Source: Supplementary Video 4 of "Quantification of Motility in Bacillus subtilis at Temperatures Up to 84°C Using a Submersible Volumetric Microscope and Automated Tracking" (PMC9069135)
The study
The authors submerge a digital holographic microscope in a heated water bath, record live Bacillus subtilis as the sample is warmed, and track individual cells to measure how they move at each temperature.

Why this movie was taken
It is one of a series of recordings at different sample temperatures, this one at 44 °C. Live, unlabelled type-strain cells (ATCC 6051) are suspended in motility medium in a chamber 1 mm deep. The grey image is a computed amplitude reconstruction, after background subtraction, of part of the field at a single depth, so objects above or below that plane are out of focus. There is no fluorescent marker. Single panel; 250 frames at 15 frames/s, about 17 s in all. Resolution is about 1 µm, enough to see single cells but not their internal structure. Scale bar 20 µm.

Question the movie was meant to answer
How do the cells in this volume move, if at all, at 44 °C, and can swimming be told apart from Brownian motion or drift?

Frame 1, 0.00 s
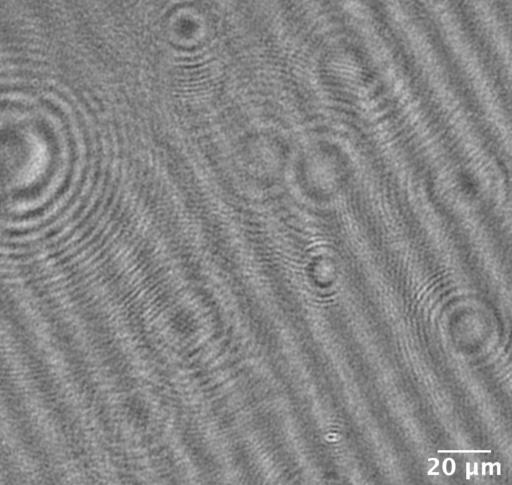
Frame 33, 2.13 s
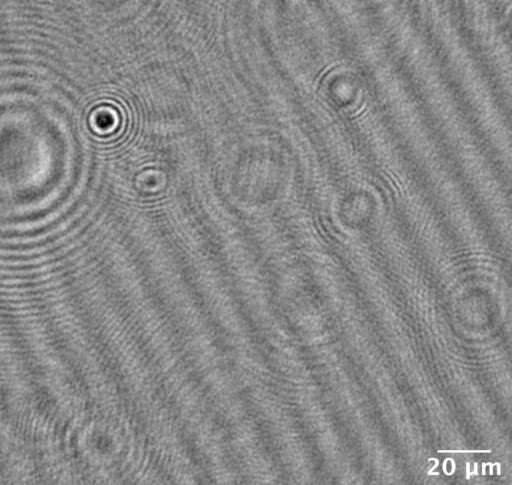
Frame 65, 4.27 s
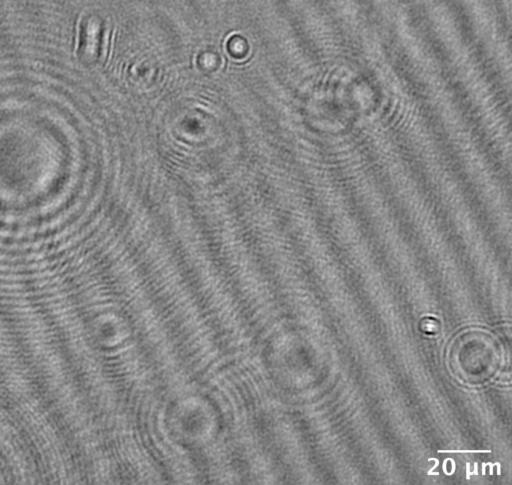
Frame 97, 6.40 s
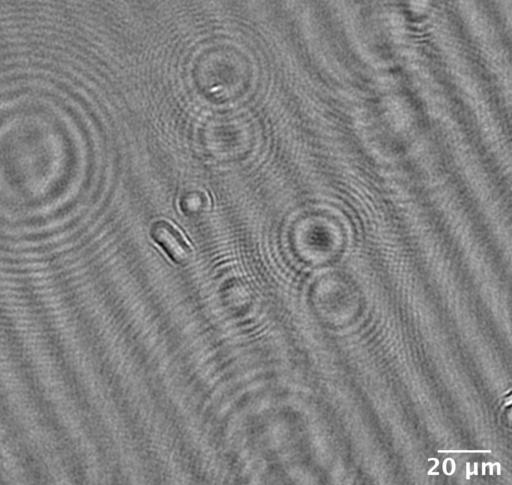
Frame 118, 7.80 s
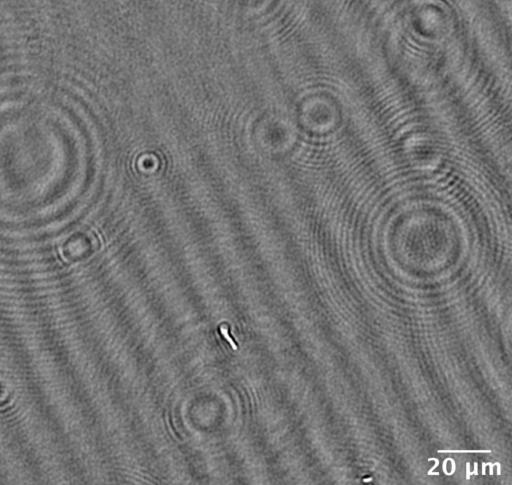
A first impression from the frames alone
Paired fringe fans report body axis, and the rod stays aligned with its heading through a turn. Seen: the cell's strongest fringes form two opposite fans. They lie above and below it while it travels left (about 1.9 s), become oblique (2.1-2.3 s), and lie to its two sides when it travels up (2.8-3.3 s). The fans stay roughly perpendicular to the path while the heading turns by close to 90 degrees. Established: a thin rod diffracts most strongly across its short axis. Inference: the body axis rotates with the path, as in steered forward swimming, not a stop, random re-aim and restart. The same cue, with fans closing into full circles (for example the right-hand cell at 9.47 s), would mark rods tipped end-on. This gives orientation even without body resolution, and could separate swimming from drift because a drifting rod need not align with its motion.

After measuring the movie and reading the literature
Blurred fringes show which way swimming bacteria point
In one 44 °C movie of Bacillus subtilis, the paired fringes around out-of-focus cells show which way each rod points, and in 19 of 21 tracks the rod lay within 30 degrees of its path (typically 9), unlike slowly drifting killed cells; but the turn singled out by the first reader contains a brief near-stop, so it is not one smooth steered bend.

First, what is missing: no control in these movies drifts as fast as the swimmers (about 40 um/s), and the fastest available, killed cells at 84 C, came out partly against the claim: 3 of 5 tracks lay within 30 degrees of their drift. Those objects are nearly round and have few usable frames, so they neither refute nor clear it.

A swimming rod should point where it goes; a dead drifting one need not. The first reader proposed that the blurred fringes around out-of-focus cells reveal that pointing. For the named cell, the fan rotates with the path and stays within about 25 degrees of perpendicular to it in 38 of 39 frames. Refocusing the published image turns the fringes into a visible rod, a median 13.6 degrees from heading against 26-65 degrees when the series are shifted in time. Simulated rods give the same fans, closing to rings as they tip end-on.

At 44 C, 19 of 21 tracks lie within 30 degrees of their path, typically 9; killed cells at 28 C do so in 2 of 13, typically 57, and drifting cells at 84 C in 0 of 5. All 6 motile tracks at 28 and 34 C align, a small number.

The main rival is motion blur: a smeared dot makes the same fans, and exposure time was not found. It is unlikely, because pooled body length does not follow speed, slow dead cells are equally elongated, and the target stays elongated while nearly stopped.

The reading of the turn is half right. Its first bend, about 55 degrees, is made at 43-62 um/s with the body turning along. Then 3D speed falls to 11-22 um/s at frames 38-40, the fans weaken, and the cell leaves about 35 degrees away. That looks like a short tumble with tipping, but flagella are invisible and the mechanism is untested. Over 28 turn events, half kept more than half of run speed.

An exploratory lag of body axis behind path is weak, and its slope changes with speed, unlike a fixed pivot.

The source paper tracks points and calls distinct direction changes run-and-tumble; the text passages, Figs 3-7 and supplement examined contain no body-axis measurement. Body angle from holograms is known for E. coli (review PMC11170804). What remains new is B. subtilis at 44 C, recovered from a single published plane: useful for separating swimming from slow drift, but a known kind of result.

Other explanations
1. Motion blur imitates a rod (about 6%). A dot smeared over 3 um gives equally strong perpendicular fans (0.55); exposure time was not found in the passages read; and 3 of 5 killed 84 C drifters at 18-23 um/s align. Also for it: length rises weakly with speed within tracks (median rank correlation 0.21). Against: those drifters are only 1.2-1.4 long-to-wide, versus about 3 for swimmers; pooled length-speed correlation 0.04, with length equal below 8 and at 35-50 um/s (0.97 vs 1.02); killed cells at ~2 um/s are elongated (1.7-4.7); the target has aspect 4.3 and 3.8 at f38-39 at 10-19 um/s in plane.
2. Diagonal stripes or neighbour rings (about 2%). Against: the fan turns with the cell; tracks at many headings align. Neighbour overlap does affect f18-24.
3. Passive flow or shear alignment (about 3%). For: the killed 84 C tracks. Against: 0 of 5 at live 84 C; swimmers head in many directions within one field.
4. Whole turn is steering (15%): against, the near-stop. Whole turn is a tumble (5%): against, 43-62 um/s at f26-35.
5. Rounder rings at f40-41 are noise or overlap, not tipping (30%). For: aspect ratio does not fall at slow speeds in general.

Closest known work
PMC11170804 (opened, passages), nearest known: a review stating that orientation, tumbling and wobbling of individual E. coli were measured from holograms (its refs 62, 80, 160), and body-angle rotation in runs, tumbles and pole reversal by Wang, Garmann and Manoharan 2016 (ref 161); it also lists wobble and pitch angles (ref 166). Same: rod axis versus swimming from holograms. Left as new: B. subtilis at 44 C, recovered from a published single-plane movie. The primary papers were not opened.
PMC5435708 (opened in part): axis of swimming E. coli from in-plane images, trusted only for aspect ratio >=3. Differs in species and method.
PMC5082759 and PMC8291660 (search results only): E. coli holographic tracks near walls; tumble hydrodynamics.

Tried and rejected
Smooth steering through the whole turn: rejected by the near-stop. General rule for turns: of 28 turn events, 14 kept more than half of run speed and 14 did not; axis change matched heading change within a median 13 deg, with ad hoc thresholds. Tipping at every slow-down: not seen, aspect about 3 at all speeds. Alignment at low speed is poor: 37 deg below 8 um/s versus 7 deg at 35-50, partly heading noise. Reversals: not separable, axis known only modulo 180 deg. Two of 21 tracks at 44 C fail (32 and 39 deg). Fast-drift control: equivocal. First run on live 28/34 C used too high a threshold; replaced by a check, where most detections are non-motile. Frames after 118 excluded for brightness drop-outs. Checks assumed 405 nm; paper says 520 nm, which rescales depth by 0.78 and barely changes in-plane angles.

